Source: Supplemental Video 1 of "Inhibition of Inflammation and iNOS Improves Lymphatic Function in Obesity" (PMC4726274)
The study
The authors compare lean (normal chow) and diet-induced obese (high fat diet) male C57BL/6 mice, with or without topical tacrolimus (anti-T cell drug) or an iNOS inhibitor, and measure lymphatic function in the hindlimb.

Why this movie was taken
It is the lean control of a four-movie set (lean control, lean tacrolimus, obese control, obese tacrolimus). Controls in this set received Vaseline vehicle on the hindlimb twice daily for 14 days. The fluorescent dye indocyanine green (ICG; binds albumin and is taken up by lymphatic vessels) was injected into the skin of the dorsal web space of the right hind paw; near-infrared imaging began 20 min later, under isoflurane anaesthesia on a heating pad. Single greyscale panel: brighter means more ICG signal. The injection site is at top right; the imaged vessels are hindlimb lymphatic collectors. One image every 8 s for 30 min, condensed to about 30 s; the authors quantified only the final 20 min. No clock or scale bar is seen in the first and last frames.

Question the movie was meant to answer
How does the ICG signal along the collecting lymphatic vessels of a lean, vehicle-treated mouse vary over time, and how often?

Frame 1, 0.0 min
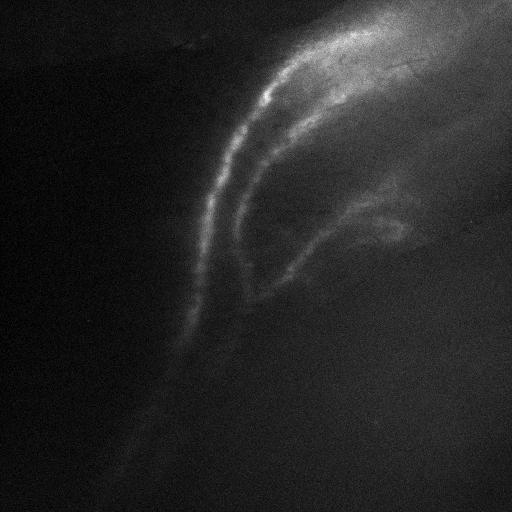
The collecting lymphatics of the hindlimb are carrying lymph away from the paw, and about 20 min after injection they have already loaded with ICG. In mouse skin generally, blind-ended initial lymphatics take up albumin-bound dye and pass it to collectors, where one-way valves divide the vessel into lymphangions. Lymphatic muscle cells around each lymphangion depolarise spontaneously and contract, pushing lymph through the next valve. Stretch raises the rate, while endothelial nitric oxide, produced in phase with flow, helps the muscle relax and refill. Inflammatory cells expressing iNOS can swamp that local signal, so this lean, vehicle-treated limb provides the baseline pumping rhythm for comparison with obesity and tacrolimus.

Here two roughly parallel collectors emerge from the dye-rich tissue near the injection site, the outer one holding more ICG. Its signal is uneven, with brighter stretches and narrower gaps, which probably reflect lymphangions at different filling stages or valve sites. Both fade proximally, either because less dye has reached there or because the vessels run deeper. A thinner, fainter branch with a looped end converges on the inner collector, probably a tributary, though its flow direction is unknown. One frame cannot show contraction; that needs repeated rises and falls of ICG at fixed points.

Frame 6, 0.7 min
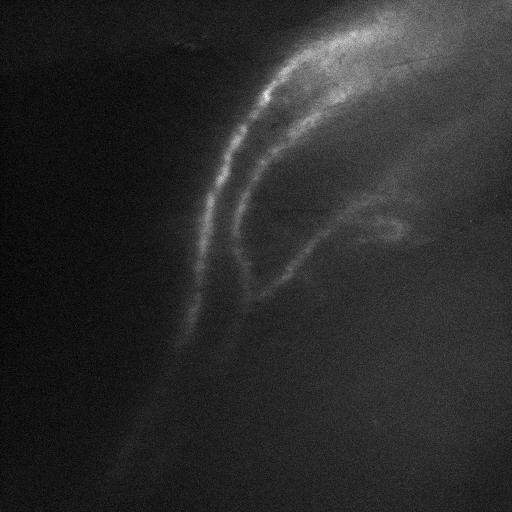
The inner collector passes a bolus of lymph while the outer one stays loaded, so the two vessels are not filling in step. ICG in the inner vessel's curved segment dips slightly over the first 8 s. By 0.3 min it has risen along the whole curve down to the junction with the thin branch, and it stays raised through 0.7 min. The neighbouring outer vessel shows no matching jump, which argues against a limb-wide brightness shift. Lymphatic muscle upstream probably contracted and pushed dye-rich lymph through open valves into a partly emptied segment. A passive surge from the paw could look the same.

The segment gains dye almost all at once, so 8 s sampling is too slow to show the direction in which the filling spread. The thin branch dims slightly at its distal end, possibly draining toward the junction. One dip and refill does not establish a rhythm, and any twitches lasting only a few seconds could fall between images.

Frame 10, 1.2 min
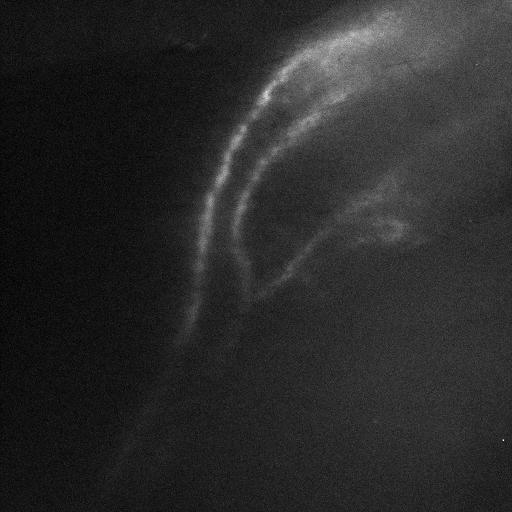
The inner collector empties and refills once, the clearest pump-like cycle so far. At 0.8 min its curved segment loses most of its ICG down to the junction, while the stretch toward the paw brightens and ends abruptly where the dim segment begins. By 0.9 min the curve is full again, and it stays so through 1.2 min. Lymphatic muscle around this segment probably contracted and expelled its lymph, then relaxed and drew in dye-rich lymph held upstream. The abrupt boundary suggests a valve closed against backflow, although no leaflets are visible.

The outer collector shows no matching loss, so a limb-wide brightness change is unlikely and the vessels appear to be paced separately. External compression of the inner vessel alone remains possible. The earlier dip and refill now looks more like a weaker or partly sampled cycle of this segment than a surge from the paw. The two low points are roughly 40 s apart, but one interval is not yet a rhythm.

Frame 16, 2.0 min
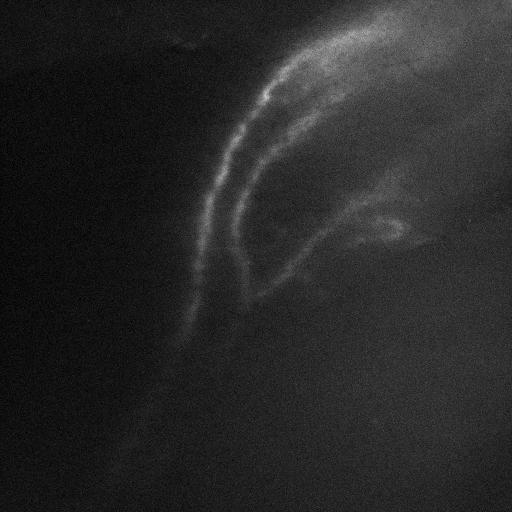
The inner collector goes through another emptying and refilling cycle, which strengthens the case for repeated pumping by the same segment. Its curve loses part of its ICG at 1.3 min and is lowest at 1.5 min, while the stretch toward the paw brightens up to the same sharp boundary. At 1.6 min the curve refills as that upstream stretch dims, as expected if held-back lymph passes through a valve at the boundary. The curve then stays full through 2.0 min.

The low phase lasts at least 8 s. Single contractions of mouse collectors usually take only a few seconds, so this dip probably includes delayed refilling or several unresolved twitches. The outer collector stays loaded, so it is either paced separately or changing too little to detect. The curve's three low points, at 0.1, 0.8 and 1.5 min, are each about 40 s apart, the first hint of a steady pace. The full curve at 2.0 min is compatible with that pace, because only about 30 s have passed since the last low point.

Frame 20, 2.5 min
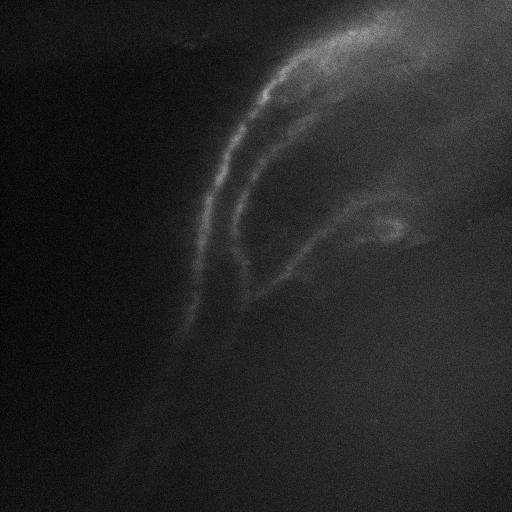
The inner collector's curved segment pumps again, and this time its refilling is spread over two images. Still full at 2.1 min, the curve dims by 2.3 min and nearly loses its ICG near the junction, while the stretch toward the paw stays bright. The curve is partly refilled at 2.4 min and continuous again by 2.5 min, as that upstream stretch fades. Lymphatic muscle probably contracted and ejected lymph proximally, then relaxed and admitted the lymph held upstream. Recovery over about 16 s is slower than a typical muscle twitch, suggesting that inflow limits refilling.

The thin branch's end at the junction fades and returns with the curve, supporting a connection there, though not its flow direction. The outer collector stays loaded.

Low points now recur every 40–48 s, about 1.4 visible cycles per minute. That is a fairly even pace, and a minimum estimate if brief contractions fall between images. ICG cannot be followed arriving downstream, so ejection is inferred.

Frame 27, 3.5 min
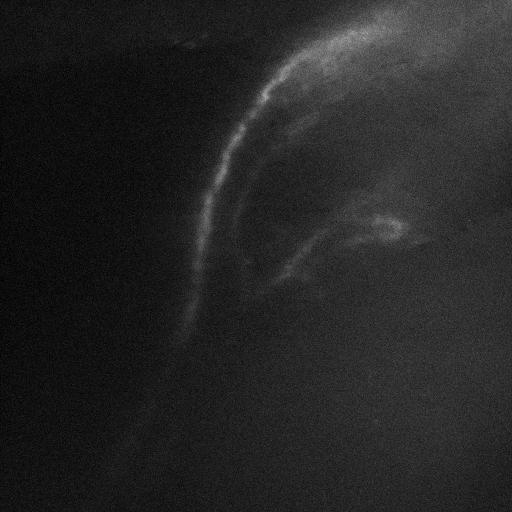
The inner collector empties twice more, which strengthens the case for intrinsic, repeated pumping. Its curved segment loses ICG near the junction by 2.7 min and along most of its length by 2.8 min, refills by 2.9 min as the bright upstream stretch dims, then empties again between 3.3 and 3.5 min. The upstream stretch is again bright up to the same boundary, as expected if a valve there holds lymph back. Both times the end near the junction dims first, so contraction or drainage may begin downstream and spread back toward the paw, though 8 s sampling cannot settle this.

These low points are about 40 s apart, keeping the visible rate at one to two cycles per minute. The refilled curve at 3.2 min is dimmer than at 2.5 min, probably because less dye is arriving. The thin branch also loses ICG along its upper arch and near the junction, while the outer collector stays loaded, so the fading is not limb-wide.

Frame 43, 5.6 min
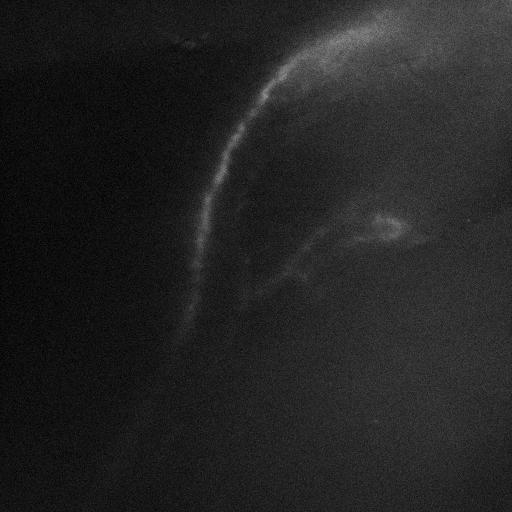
The inner collector keeps cycling while it runs out of dye-laden lymph. Its curve refills weakly by 3.9 min, empties at 4.0 min, regains a little by 4.3 min, and drops again at 4.7–4.8 and 5.5 min, each refill fainter than the last. These low points remain roughly 30–50 s apart, so the muscle probably holds its earlier pace while dye supply falls. Unlike in earlier emptyings, the stretch toward the paw also fades, so little labelled lymph is visibly held back at the presumed valve. By 5.6 min the signal is too faint to tell continued contraction around unlabelled lymph from a quiet or narrowed segment.

The thin branch carries a bolus. Its upper arch is brightest at 4.7–4.8 min, the limb leading to the inner collector then brightens until 5.5 min, and by 5.6 min both have lost dye while the looped end stays loaded. This order favours flow from arch to limb to inner collector, as in a tributary, though it could be pumping or passive drainage. The outer collector stays loaded, losing only some ICG nearest the paw.

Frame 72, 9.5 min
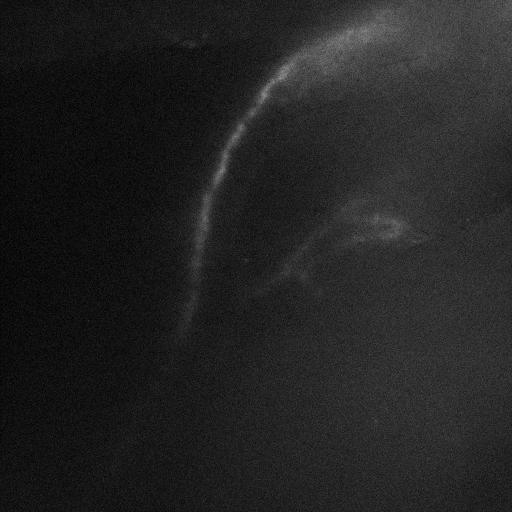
The outer collector has begun to pump visibly. Its lower, proximal stretch loses about a third of its ICG at 5.7–5.9 min, over 40% at 7.5 min and about 70% at 8.5 min, refilling within 8–16 s each time. The stretch nearer the paw stays loaded up to a fixed boundary, and in the first two events it dims one image later, as the lower stretch refills. Lymphatic muscle below the boundary probably contracts, then refills from the lymph held above a valve. Three separate emptyings with recovery make passive drainage unlikely. They are 1.1–1.6 min apart.

The thin branch's upper arch cycles too. It is nearly empty at 6.7, 7.3, 8.1 and 9.2 min, refilling in between, and is refilling again at 9.5 min. From 8.5 to 9.1 min its limb fills, and at 9.2 min arch and limb are low together, as if one bolus had been passed on toward the inner collector. The tip of the loop brightens slightly when the arch empties, so lymph may be briefly held in the loop. Arch and outer collector do not empty in step.

The inner collector is nearly free of ICG, so its pumping cannot be read.

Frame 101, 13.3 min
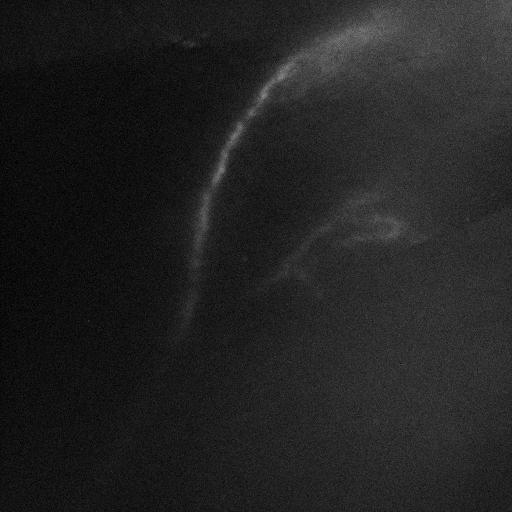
The outer collector goes on pumping. Its lower, proximal stretch loses roughly 30–45% of its ICG at 9.9, 11.3 and 12.0 min and refills within about 16 s. As two of these emptyings begin, at 9.9 and 11.2 min, the stretch nearer the paw briefly gains dye, as expected if a closed valve makes lymph accumulate above the contracting segment. The intervals, from 0.7 to 1.5 min, show a repeated but uneven beat.

The thin branch's upper arch also empties and refills: it is nearly empty at 10.7, 11.6 and 12.9 min and fuller at about 10.0, 11.3, 12.3 and 13.3 min. Before the arch is lost at 11.6 min the limb toward the inner collector brightens, then dims, which again fits lymph being passed from arch to limb and onward. Repeated losses that recover within about half a minute favour contraction over passive redistribution, though small pressure changes could contribute. The arch's beat is uneven as well, and its emptyings do not coincide with those of the outer collector.

The inner collector remains nearly free of ICG, consistent with exhausted dye supply, so any continued contraction there is unreadable.

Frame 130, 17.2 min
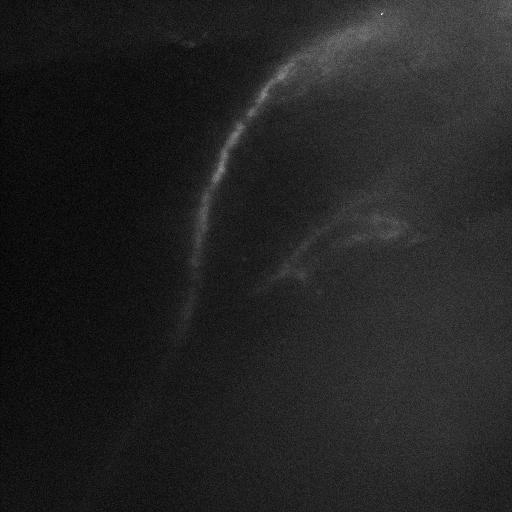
The outer collector empties three more times. Its lower, proximal stretch loses about a third of its ICG at 13.5–13.6 min, nearly two thirds at 14.3 min and about half at 15.6 min, refilling within 8–16 s. At 13.5 and 15.6 min the stretch nearer the paw brightens as the lower one dims, then settles back, which fits lymph held above a closed valve and released on refilling. The bright stretches and gaps above the boundary keep their places, as expected if they reflect fixed lymphangion or valve anatomy. No emptying follows between 15.6 and 17.2 min, so the beat remains uneven.

The thin branch's upper arch is partly emptied from 14.1 to 14.5 min, nearly empty at 15.6 min, fullest at 16.1 min and nearly empty again at 16.8 min. At that last loss the limb and the fork with its side spur brighten, a clear hand-off toward the inner collector, probably driven by lymphatic muscle in the arch. The arch is partly refilled by 17.2 min. The outer collector and the arch empty together once, at 15.6 min, but otherwise keep separate timing.

The inner collector stays nearly free of dye, leaving its pumping unreadable.

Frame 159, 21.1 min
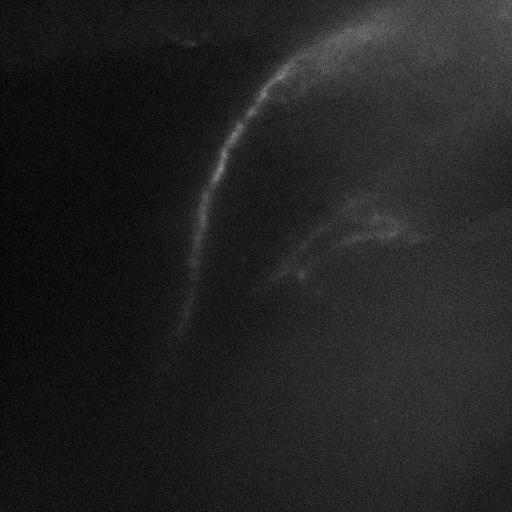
The outer collector keeps pumping strongly: its lower, proximal stretch loses roughly 50–70% of its ICG at 17.7, 19.1 and 20.1 min, and the loss is mostly made good within 8 s. The stretch nearer the paw stays loaded or brightens slightly each time, so the segment is probably emptied by its own muscle while a valve at the boundary holds back upstream lymph. These emptyings are 1.1–1.3 min apart and follow a gap of about 2 min, so the beat wanders.

The thin branch's upper arch is quieter. It holds a fairly even, faint signal until 18.6 min, is nearly empty at 18.8–18.9 min, refills by 19.1 min and stays fuller until about 19.9 min. The limb toward the inner collector is then brightest, and dims by 20.4 min, which fits lymph moving from arch to limb and onward. After that both parts carry little dye through 21.1 min. One clear arch emptying in almost 4 min may mean slower pumping, or too little labelled lymph to reveal each beat.

The inner collector remains nearly free of dye, so its pumping is still unreadable.

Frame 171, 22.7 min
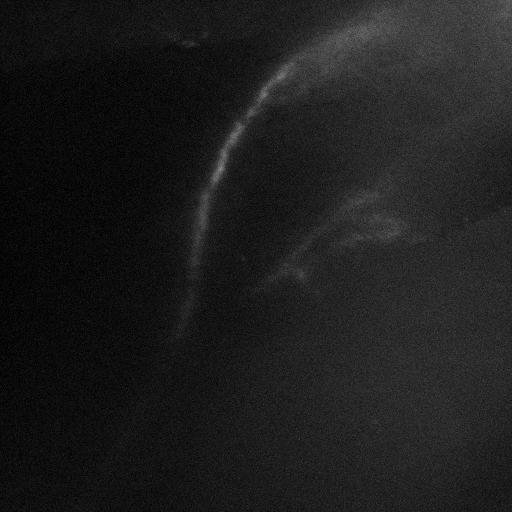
The outer collector empties and refills once more. Its lower, proximal stretch loses nearly half of its ICG at 22.0 min, is still low at 22.1 min and is full again by 22.3 min, while the stretch nearer the paw stays loaded or gains a little. Lymphatic muscle in this group of lymphangions probably contracts and then refills from upstream. The emptying comes almost 2 min after the previous one at 20.1 min, so the beat stays uneven. The faint proximal extension also weakens at 22.0 min and recovers, as expected if less lymph occupies the vessel further along at that moment.

The thin branch's upper arch empties too. Still faintly filled at 21.5 min, it is almost gone at 21.6–21.7 min, refills by 22.1 min and remains loaded through 22.7 min. From 21.7 to 22.4 min the last stretch between the spur's fork and the inner collector carries almost no dye, so little labelled lymph is leaving the branch while the arch recovers. The arch loses its dye about 25 s before the outer collector does, so the two remain separately paced.

The inner collector's dye-poor state persists, so its pumping is still unreadable.

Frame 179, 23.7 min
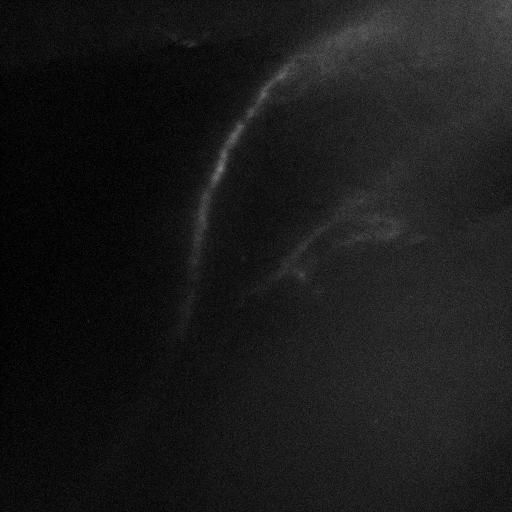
The outer collector pumps again. At 23.3 min its lower, proximal stretch loses about half of its ICG, while the part nearer the paw brightens slightly and ends near where the loss begins. Most of the dye is back at 23.5 min and the stretch is refilled by 23.6 min. Lymphatic muscle there probably contracted and expelled lymph, while a valve at that boundary may have held back the lymph upstream. The faint proximal extension weakens in the same image as the lower stretch, so any order of emptying is faster than 8 s sampling can show. This low point comes about 80 s after the one at 22.0 min, within the range of earlier intervals.

The thin branch's upper arch fades gradually by 23.1 min without emptying, while its limb gains ICG. By 23.6 to 23.7 min a faint trace runs from the fork at the side spur toward the inner collector, along the last stretch of the branch. This fits lymph draining from arch to limb and on toward the inner collector, though passive flow could do the same. The inner collector's own curve remains nearly free of dye.

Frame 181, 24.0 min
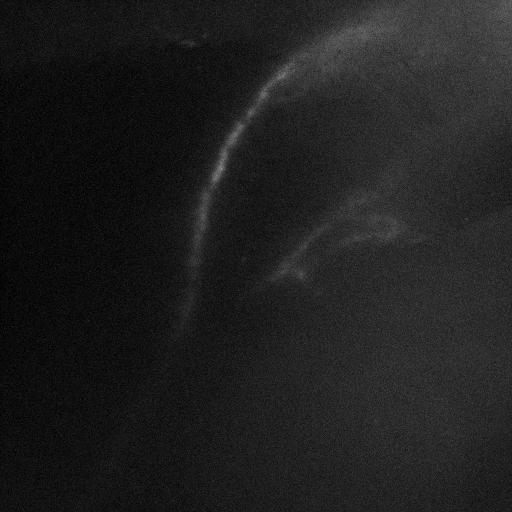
The thin branch's outflow past the spur's fork falters. At 23.7 min the faint ICG trace still runs along the last stretch toward the inner collector. It is shorter and broken by 23.9 min and weakest at 24.0 min, while the fork and spur become brighter. The small volume of labelled lymph that got through was probably pushed onward or diluted by unlabelled lymph, with the next portion collecting at the fork, perhaps behind a closed valve. Slippage back toward the fork could look similar, so this does not prove forward flow. The arch, limb and loop stay loaded, with no clear exchange between them.

The outer collector remains filled along its proximal stretch, with no new emptying in the roughly 40 s since 23.3 min. That pause is shorter than most earlier intervals between its low points, so it is probably the filled phase between contractions, although twitches between images could be missed.

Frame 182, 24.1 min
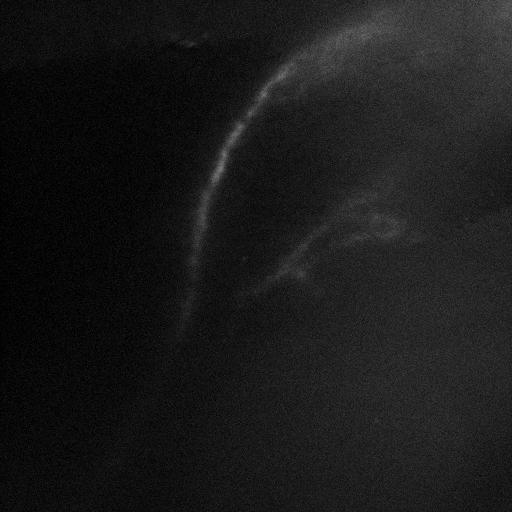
The thin branch sends another small portion of ICG-labelled lymph past the spur's fork. Within 8 s the fork and its short side spur dim slightly, while the trace beyond them more than doubles in strength, running along the last stretch toward the inner collector. Loss on one side of the fork with gain on the other cannot be a general brightness change. It supports the earlier idea that lymph collected at the fork, perhaps behind a closed valve, and was then released onward, which makes slippage back toward the fork a less likely account of the fading at 24.0 min. Lymphatic muscle in the limb or around the fork probably drove the release, though a small pressure difference could also do it.

The trace was last clear at 23.7 min, so outflow returned after roughly 25 s; one repeat does not set a rate. The outer collector stays filled along its proximal stretch, with no new emptying about 50 s after its last low point.

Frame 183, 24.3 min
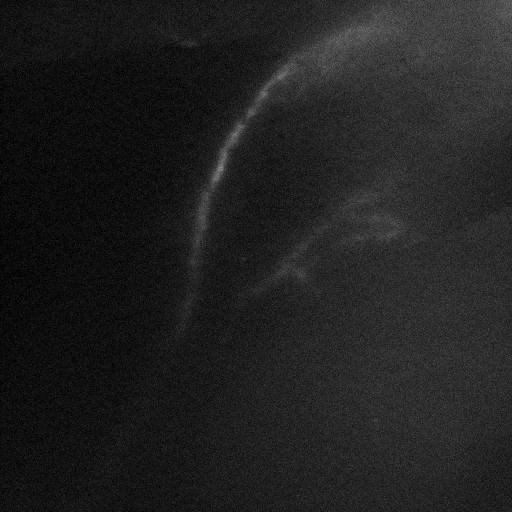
The thin branch is still passing ICG-labelled lymph beyond the spur's fork, so the outflow that returned at 24.1 min has lasted into a second image. The trace along the last stretch toward the inner collector is as strong as before, while the limb feeding it becomes a little fainter and less sharply outlined. Loss upstream with sustained signal downstream fits lymph moving from limb to outflow, and weakens the slippage account a little more. Lymphatic muscle in the limb probably drives it, though a passive pressure gradient could do the same over 8 s. The fork and its spur stay loaded, so they are probably being resupplied from the limb.

The upper arch and loop look slightly brighter, but the whole field brightens evenly, as with a change in background light, so this is not evidence of refilling.

The outer collector stays filled along its proximal stretch about 60 s after its last low point, still within the range of its earlier intervals.

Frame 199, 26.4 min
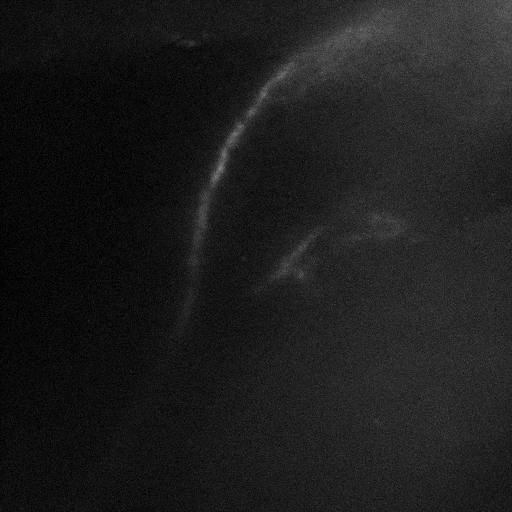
The thin branch's upper arch goes through two sharp emptyings, the clearest view yet of its pumping. The arch holds ICG at 24.7 min, is almost empty by 24.9 min, is filled from 25.3 to 26.1 min more strongly than for most of the recording, then is lost from 26.3 to 26.4 min. Each time, the limb stays loaded and ends abruptly where the arch begins, and in the second emptying it also brightens. Lymphatic muscle in the arch probably contracts and pushes lymph into the limb, with a valve at that boundary preventing return. These low points are about 90 s apart, after a gap of more than 3 min since the arch last emptied.

As the arch refills at 25.3 min, a faint streak continues from it toward the paw, so it may be fed directly from that side as well as from the loop. Outflow past the spur's fork waxes and wanes weakly.

The outer collector also empties, at 25.5 min: its lower, proximal stretch loses about half of its ICG while the part nearer the paw brightens, and it is refilled by the next image. This comes about 2.1 min after its last low point, and the arch is full at that moment, so the two vessels remain separately paced.

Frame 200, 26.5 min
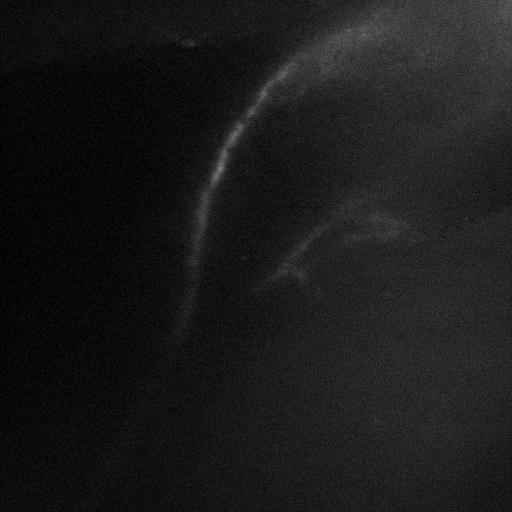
The thin branch's upper arch begins to refill within 8 s of the end of its second emptying, but it still holds only about a quarter of the ICG it had before. Dye now continues a short way past the point where the limb ended abruptly at 26.4 min, into the arch. Lymphatic muscle there has probably relaxed, letting labelled lymph enter. The loop does not clearly dim as the arch gains dye, so the source of this first refill cannot be told.

Meanwhile the limb loses almost a fifth of its ICG, and the fork and its side spur lose more. The limb may be passing its lymph onward, but the trace beyond the fork does not strengthen, so that lymph may have moved beyond view or been diluted. Some leakage from limb back into arch through an incompetent valve remains possible.

The outer collector stays filled, so this change is local to the thin branch and the two vessels still appear separately paced.

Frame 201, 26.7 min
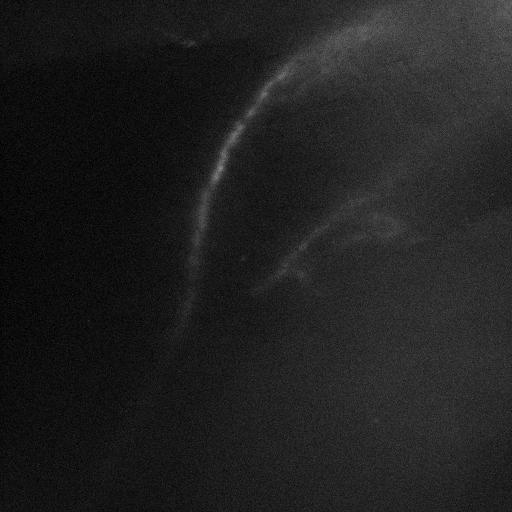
The thin branch's upper arch is refilling, about 16 s after its low point, and again forms one continuous channel with the limb. It holds roughly half the ICG it had before it emptied, so refilling is under way rather than complete. A faint streak now runs from the paw side into the arch, and the channel is unbroken from there to the spur's fork, with a slightly clearer trace beyond. The arch gains dye while the limb stays loaded, which makes backward leakage from limb to arch, raised at 26.5 min, less likely. Lymphatic muscle in the arch has probably relaxed, with lymph entering at least partly from the paw side and any valve between arch and limb now open.

The loop shows no clear loss, so it need not be the main source of this refill, although a small contribution could go unseen. The whole field brightens evenly with background light, but the arch and streak gain signal above that rise, so their filling is real.

The outer collector remains filled, with no new emptying.

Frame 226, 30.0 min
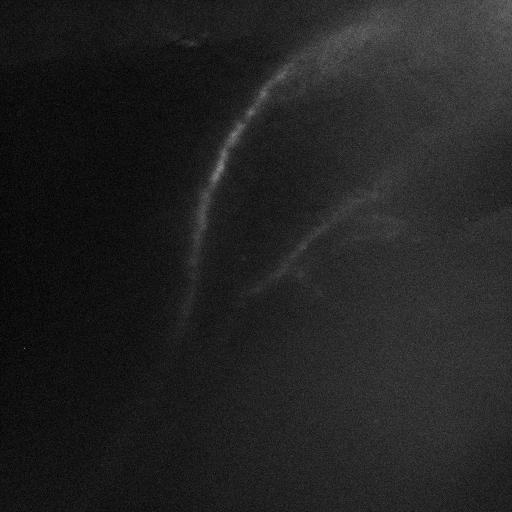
The outer collector and the thin branch are both still pumping at the end of the recording. The outer collector's lower, proximal stretch loses about half of its ICG at 27.2 min and about 60% at 29.3–29.5 min, refilling by 27.5 and 29.6 min, while the part nearer the paw stays loaded or brightens up to the same boundary. Lymphatic muscle there probably contracts repeatedly, with a valve at the boundary holding back upstream lymph. These low points are about 2.1 min apart, with none between them.

The thin branch's arch fills steadily until 27.9 min, empties abruptly at 28.0 min, refills by 28.5 min and empties again at 29.7 min; at 30.0 min it is refilling. At both losses the limb stays bright and ends where the arch begins, and at 29.7 min the trace beyond the spur's fork strengthens, supporting flow toward the inner collector. Counting from 26.4 min, the arch's emptyings now come 1.6–1.7 min apart, its steadiest run.

The loop keeps losing dye, so labelled lymph there is running low. The inner collector remains nearly free of dye. This lean limb therefore shows repeated, separately paced pumping, with visibility limited by sampling and dye supply.

